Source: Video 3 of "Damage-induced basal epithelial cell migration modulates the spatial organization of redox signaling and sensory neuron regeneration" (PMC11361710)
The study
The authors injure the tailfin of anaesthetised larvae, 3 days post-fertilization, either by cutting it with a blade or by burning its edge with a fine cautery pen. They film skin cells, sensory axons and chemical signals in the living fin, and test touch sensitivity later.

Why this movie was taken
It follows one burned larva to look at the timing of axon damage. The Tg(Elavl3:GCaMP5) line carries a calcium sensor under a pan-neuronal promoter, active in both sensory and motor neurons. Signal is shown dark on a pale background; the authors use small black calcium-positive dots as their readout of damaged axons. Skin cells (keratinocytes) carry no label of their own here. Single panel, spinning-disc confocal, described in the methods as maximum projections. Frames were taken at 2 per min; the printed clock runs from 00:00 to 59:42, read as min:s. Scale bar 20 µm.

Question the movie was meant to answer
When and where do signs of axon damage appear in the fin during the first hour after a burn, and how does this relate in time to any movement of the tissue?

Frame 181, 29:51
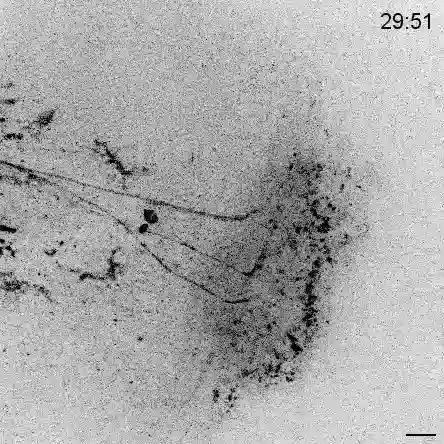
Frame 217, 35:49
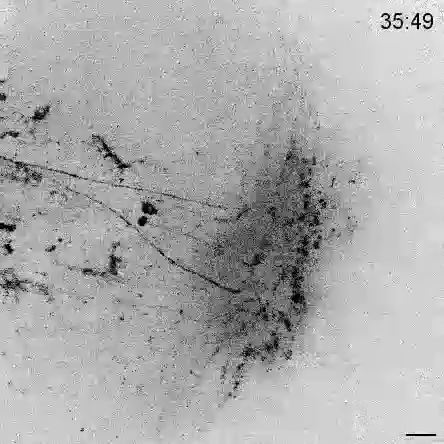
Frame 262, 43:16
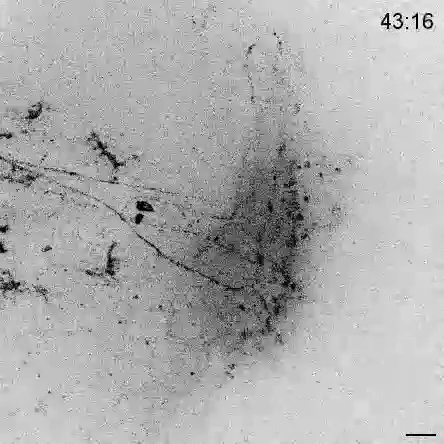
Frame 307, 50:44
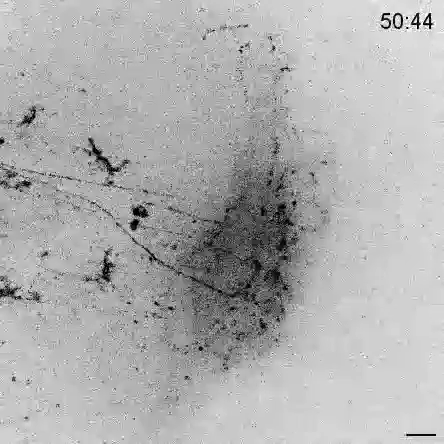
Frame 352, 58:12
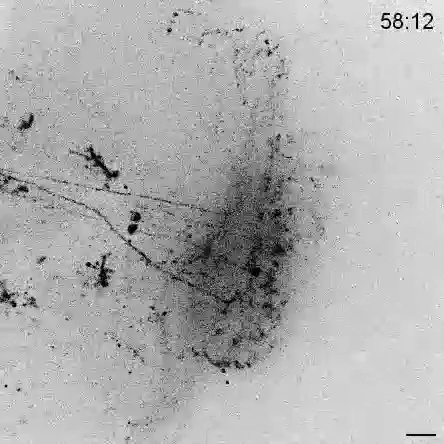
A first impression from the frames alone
Faint streaks form at the flanks before neurites light up along them. From about 29-37 min, before the first flank neurite, faint linear streaks run from the dark wound tissue into the fin at both flanks. The first neurites (39-41 min) rise roughly in line with the streaks on one flank. The late dotted arc (about 57 min) lies near the streaked region on the other. Skin pulled toward a contracting wound is expected to wrinkle or align along tension lines, so the late damage may mark endings strained where the contracting skin is most sheared or folded. This would give the second damage episode a mechanical cause distinct from heat and from the outward sweep. The streaks could instead be faint neurites before their calcium rises, or folds that lift tissue into the imaged depth. The overlap is judged by eye and the causal link is inferred.

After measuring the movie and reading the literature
Streaks flank a burn; nerve link not shown
In one burned fish larva, faint lines fan out on both sides of the gathering wound, but only one of six nerve branches that lit up later clearly did so where a line was already visible, so a link between the lines and nerve damage is not shown.

The claim needed each late nerve branch to light up on a streak that was already there. In this one fish, that holds clearly for 1 of 6 branches. One more had earlier signal only in its last minutes of darkness, which could be its own calcium rising. Four did no better than displaced copies of their path, in two versions of the test. Those four include both first branches on the upper flank, and another that crosses the streak direction. The negatives are weak: the repeat test recovered only 3 of 6 known streaks in at least one time window. A link is therefore not shown, rather than ruled out.

The streaks themselves are there. On the lower flank they are strongly aligned at 24-33 min (coherence 0.48-0.69, against a 95th percentile of 0.20-0.26 in unburned fin at 30-39 min). On the upper flank they are visible in averages by 33-37 min, but the measure is near the null and gives no sharp onset; boxes farther out were within the null. The boldest lower streaks are clumps of original burn debris; two followed by position went from near-round at 20 min to clearly long by 23-26 min.

What the lines are is inferred, as the skin carries no label here and no depth information survives. Skin stretched and perhaps folded toward the wound is the best reading. By eye, Video 1 shows elongated skin cells and a crease after a burn, and Video 4 shows transverse lines, neither seen in the cut or isotonic halves. My orientation measurements in those movies did not confirm this. Figure 5F shows lines converging on the burn at 6 h with a dye that does not mark nerves, although the matching isotonic fin is too dim to be a firm negative, and Figure 4D shows no such lines that I could make out at 40-60 min.

The nearest known work is the source paper, which already says that axon damage coincides with skin movement and that axons are carried along. It displays the lines in Figure 5F without comment; no figure relates them to damage. Papers opened on burned fin collagen and on fin contraction make no such link in the passages read. What remains new is small: flank lines and lengthening debris in one fish.

Whether strain damages these endings is untested. It would need labelled skin, a calcium-independent axon label, blocked contraction and several fish.

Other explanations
1. Strain along the streaks causes the late axon damage (first reader), about 0.1. For: A and B run roughly parallel to the upper streaks; F lights on an earlier line. Against: 4 of 6 neurites no better than displaced copies in two versions of the test, C crosses the streak direction. Weakened, not excluded, because the test recovers only about half of known streaks.
2. Some streaks are axons before a full calcium rise, about 0.25 for F and D, about 0.1 for the set. For: F's earlier signal simply intensifies; D's appears only in the last minutes. Against: similar lines with a non-neuronal dye.
3. Fin fibres (actinotrichia or collagen) bunched by contraction, about 0.1. For: such fibres are radial (established knowledge). Against: burns remove fibre signal near the wound (PMC5790375).
4. Compression or display artefact, under 0.05 for the lower flank and about 0.15 for the faint upper haze. Against: oblique, persistent, moving lines. For: the upper coherence is only marginal.

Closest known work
Nearest, opened: PMC11361710 (source). Same movie; already reports that axon damage coincides with skin movement and that axons are carried with skin cells. Left as new: lines on both flanks of one fish, lengthening debris, and a mostly negative overlap count (1 of 6 clear).
PMC11341088 (opened): commentary; migrating cells drag skin and displace axons; no folds in the passages read.
PMC5790375, PMC6602581 (opened, passages): burns remove collagen fibres near the wound; hours to days, no axon link.
PMC13072079 (opened, passages): drug-induced fin-fold contraction; no burn; passages read do not treat axons.
Abstracts only: PMC6952388 and PMC13405217 (strain and skin attachment in worm touch axons), PMC7721437 (ionic cues in larval skin wounds), PMC12606303 (redox-driven axon fragmentation after fin cutting, a chemical alternative).

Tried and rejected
Polar line-power test: not specific. First upper coherence box missed the streaks, re-placed after viewing, which favours finding them. Video 1 and Video 4 orientation tests failed to confirm creases. Overlap test repeated with fixed velocity and placement tolerance: same conclusion; 3 of 6 positive controls recovered. Neurites and controls were drawn by hand, after seeing the movie, in one fish. My earlier count of 'two of six' on streaks is narrowed to one, because D's earlier signal is limited to the last minutes.

